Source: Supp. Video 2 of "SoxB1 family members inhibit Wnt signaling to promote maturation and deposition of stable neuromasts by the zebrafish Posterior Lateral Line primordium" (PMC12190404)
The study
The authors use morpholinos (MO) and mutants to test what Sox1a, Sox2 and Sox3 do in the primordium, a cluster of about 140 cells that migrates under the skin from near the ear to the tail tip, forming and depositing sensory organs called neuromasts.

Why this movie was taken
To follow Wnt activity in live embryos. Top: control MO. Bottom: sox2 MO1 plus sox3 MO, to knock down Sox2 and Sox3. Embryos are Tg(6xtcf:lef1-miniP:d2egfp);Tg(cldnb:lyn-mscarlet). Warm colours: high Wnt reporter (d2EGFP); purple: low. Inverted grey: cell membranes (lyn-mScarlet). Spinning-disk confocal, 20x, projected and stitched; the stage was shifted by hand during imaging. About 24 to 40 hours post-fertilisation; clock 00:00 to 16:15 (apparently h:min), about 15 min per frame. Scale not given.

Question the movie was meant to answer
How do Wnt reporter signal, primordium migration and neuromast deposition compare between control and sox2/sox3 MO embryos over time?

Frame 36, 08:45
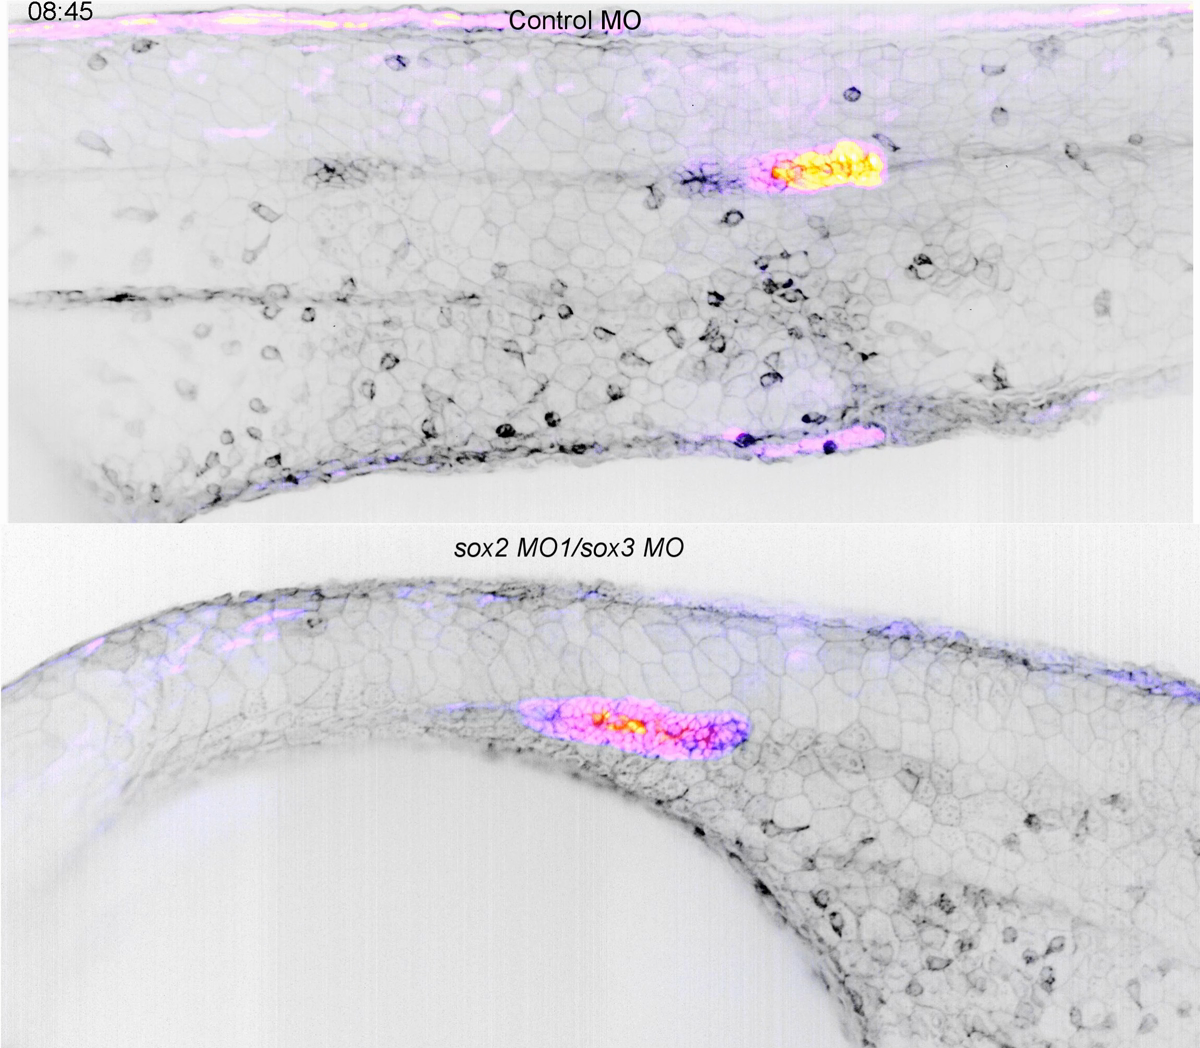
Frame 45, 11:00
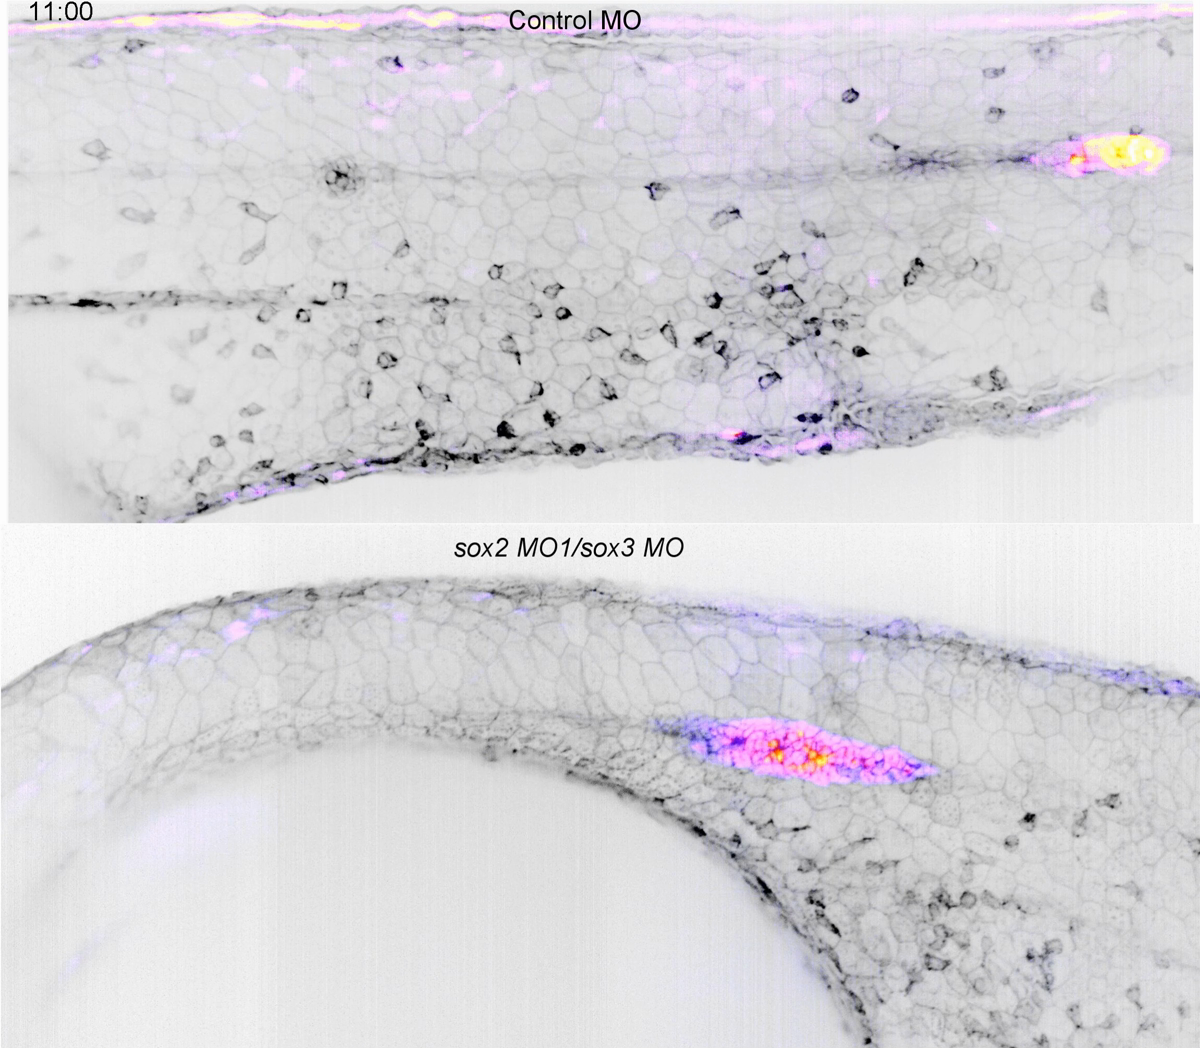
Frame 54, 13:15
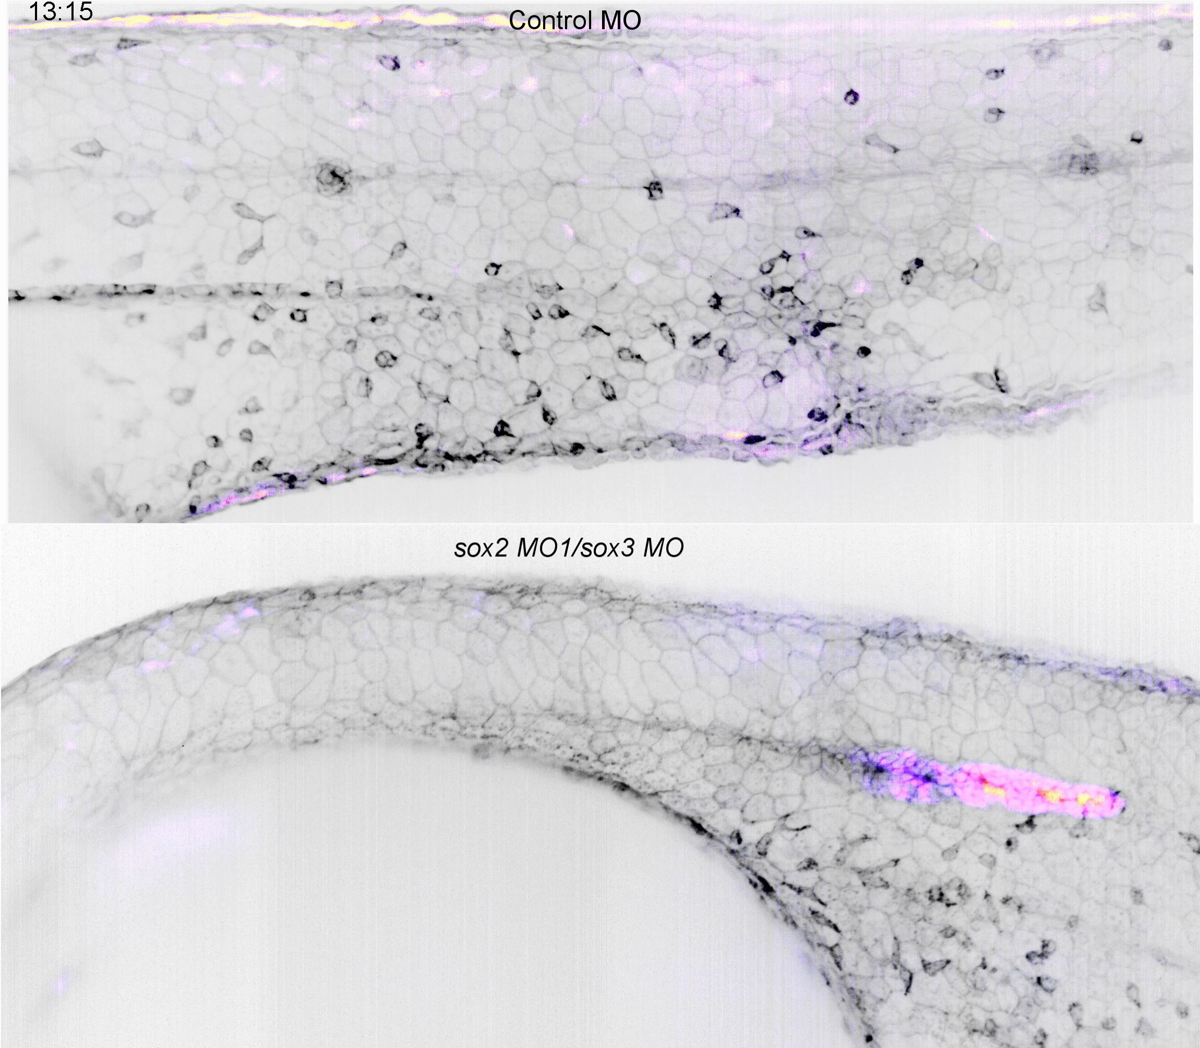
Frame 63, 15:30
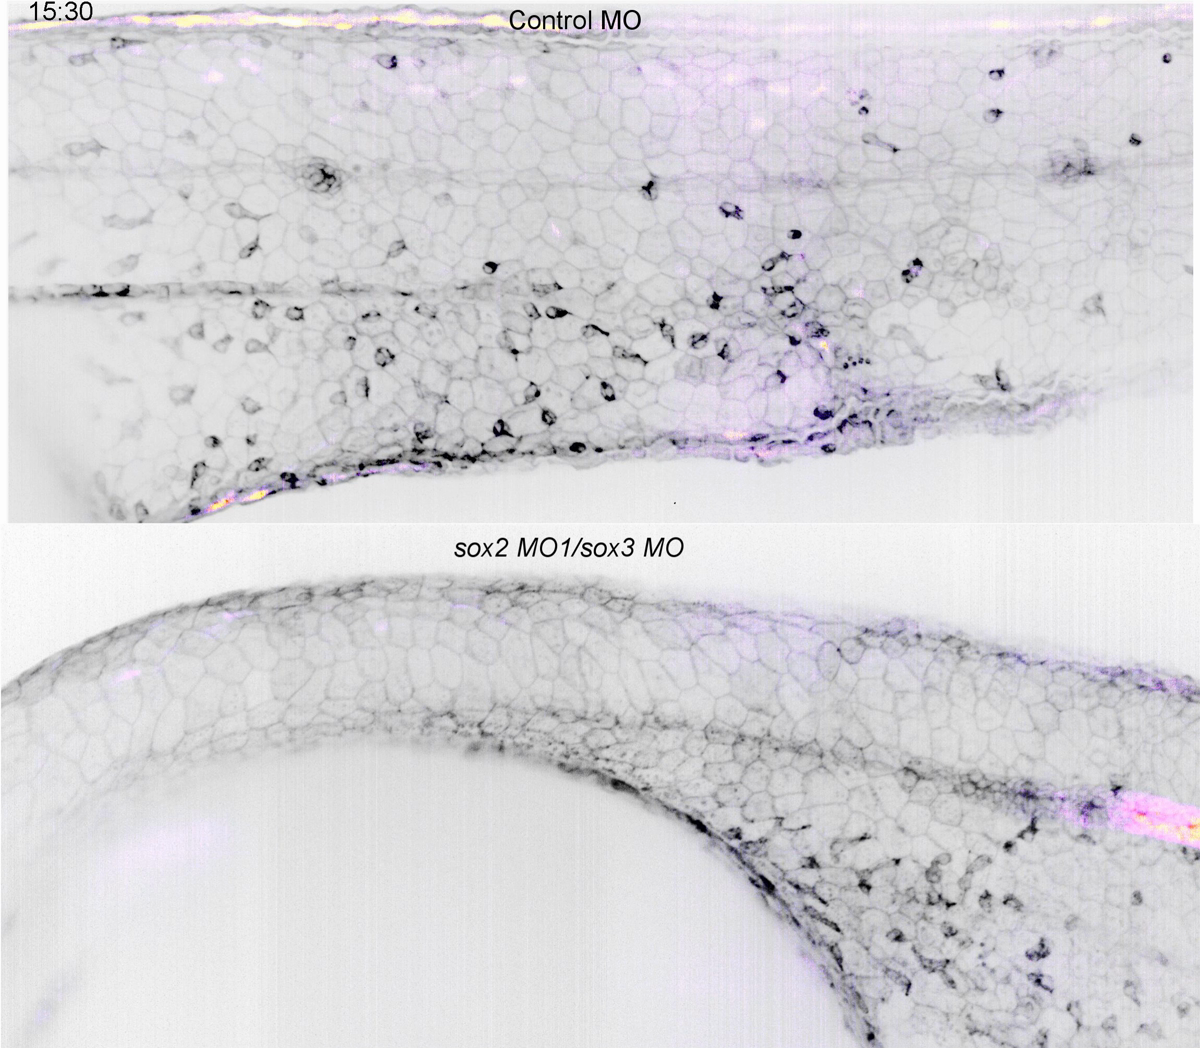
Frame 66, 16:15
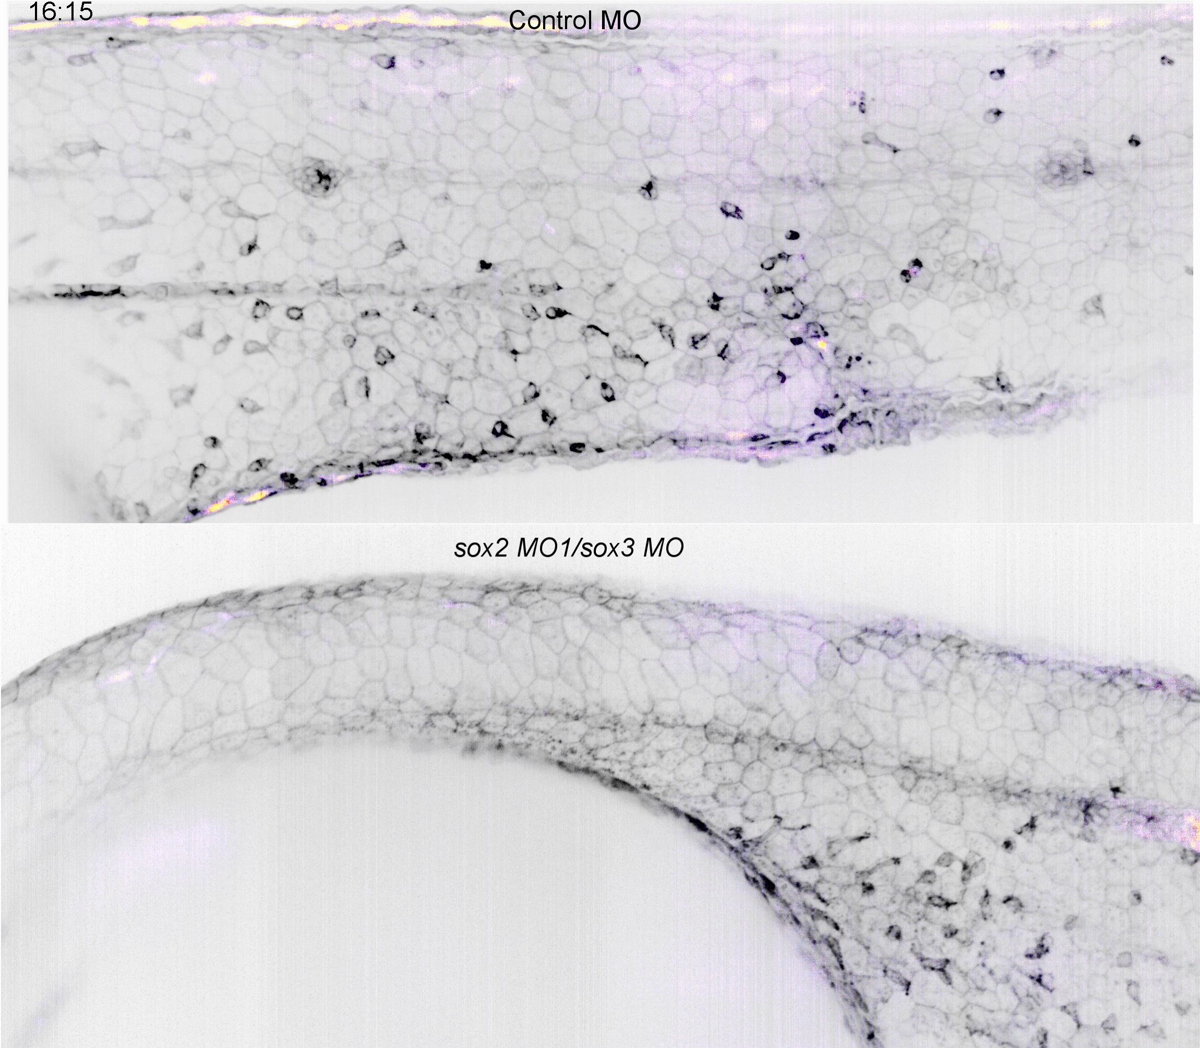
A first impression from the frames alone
Parked neuromasts appear to slide slowly headward under the skin. Seen: after the second neuromast stops its tailward creep (about 09:15), its centre drifts steadily headward in the field. The nearest small round skin cells shift much less, so the gap between organ and skin cell widens over about 7 h. The third neuromast shows a smaller drift of the same sign after 13:15. This qualifies my notes, which called the organs parked: their mutual spacing is nearly constant, but their position under the skin is not. Inference: the deposited organs may be anchored to deeper tissue that moves relative to the epidermis as the trunk grows. Alternatively, they may be pulled back by the strand or lateral line nerve, or the embryo may be turning slowly, which would shift layers at different depths. Established knowledge: landing positions are usually scored as if fixed, so sliding between layers would affect speed and spacing measured against skin.

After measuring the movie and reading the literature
Parked sense organs slip headward under the skin
In the two fish embryos of one movie, sense organs already laid down along the flank crept headward under nearly still skin, by very roughly 5 to 20 micrometres in three to five hours; a third embryo showed the same direction less cleanly, and the cause is untested.

What is missing comes first: no 3D stack, somite boundary, nerve label, cutting experiment or unmounted embryo was available, so the cause of the drift is untested.

The first reader saw control neuromast 2 slide headward under the skin. Its centre does move 26 px in 7 h, but templates following its texture move only 13-18 px, and skin junctions just ventral move 9 px the same way. Patches in its own row, on the head side, move 17 px, as much as the template; they may be strand or skin. Nearby round skin cells vary from almost none to 24 px. So in this movie the headward drift is real, yet the slip against skin lies anywhere between nearly nothing and about 16 px (10 um). Neuromast 3 agrees in direction but is weak.

The clearer evidence is the membrane-only movie (folder other2). Three of three neuromasts in two of two embryos slip headward while nearby skin moves under 1 px along the image's long axis: control trunk 17-20 px in 5 h, control tail 5 px in 4 h, morphant L1 11 px in 3 h. With a rough by-eye scale of 0.9 um/px, this is about 5-20 um. Because control and morphant both show it, it is not a result of Sox2/Sox3 loss alone; whether its size changes is untested.

What carries the organs? In both embryos of the main movie, reporter-positive fibre-like structures, probably muscle, move headward several times faster than skin, and in the control they move slowest towards the tail, though not smoothly. In the one embryo where both can be compared, the neuromast lags the fibres and later matches them. I infer that deeper trunk tissue shears under the skin and takes the organs along, which is the reader's first suggestion. Pull by the strand, rounding-up and slow turning remain open; absence of foreshortened skin was judged by eye. Headward kidney-duct movement fits too, but kidney cells are known to migrate headward from 29 hpf (PMC3399848). Agarose mounting might itself cause the shear. Not every organ always moves this way: the first control neuromast still moved tailward in frames 16-24.

The parts of the source paper examined do not report it. The nearest paper opened, PMC7688310, describes skin lifting over the primordium, not lengthwise slip. Ten searches found no report, but a key last search could not run. If it holds in free embryos, the effect is small beside neuromast spacings of hundreds of micrometres.

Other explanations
1. Slow turning of the embryo (depth parallax), about 15%. For: projections only, and both rotation and depth are unmeasured. Against: the organ lies next to the skin (established), so a rigid turn giving this slip should foreshorten the skin, and none is obvious by eye (not measured); fibre speed varies along the body.
2. Whole-field drift. Accounts for part in the main movie, where skin moves the same way. Cannot account for the membrane movie, where skin is nearly still.
3. Rounding-up after deposition, about 10% as the main cause. For: the tail-side edge moves more and the template moves less than the centroid. Against: the membrane-movie control organ moves 17.5-20 px with texture match 0.95-0.96.
4. Pull by strand or nerve, about 15%. For: right direction, and the strand row moves with the organ. Against: apparently unconnected fibres also move, faster. Cutting untested.
5. Skin moving tailward over a still trunk: the same slip in another reference frame, not separable from 'trunk moves'. In the field, the skin is the stiller layer.
6. Mounting: embryos were in 1% agarose with MS-222. It may create or enlarge the shear; this can coexist with the best explanation and is untested.

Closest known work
Nearest opened: PMC7688310 (passages). Same layers: the primordium moves in a channel between skin and somites, and the skin is lifted and returns after passage. Left as new: lengthwise headward slip of organs already deposited, not described in the passages read.
PMC3399848 (opened, passages): kidney tubule cells migrate collectively towards the head from 29 hpf at 2 to over 6 um/h. Same direction and stage; may fully explain the duct movement here. Not about neuromasts, fibres or skin.
PMC8327291 (opened, passages): notochord cell expansion elongates segmented tissue. A possible motor; no skin or neuromast slip in the passages read.
PMC5069491 (abstract opening only): caudal movement of nephron cells, a different sign.
PMC2726581, PMC13096779 (search listing only): mounting for long imaging.
Recalled leads not found by search: friction between myotome and neighbouring tissues in chevron shaping, later ventral migration of larval neuromasts.

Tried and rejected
Round skin cells as reference: they move individually. First grid flow without forward-back test mixed fibres and skin; replaced in checks. The 'skin' rows at y<140 in a check include coloured fibres (e.g. -27.8 px at x 200-290) and were not used as skin. Neuromast 3 centroid: contaminated. Early control frames 1-24 and the morphant colour signal before frame 30: kymographs only. Control versus morphant slip not compared: too few embryos, different positions and ages. Ten literature searches ran; the last one, on skin sliding over deep tissue, was refused, a real gap in the novelty check.

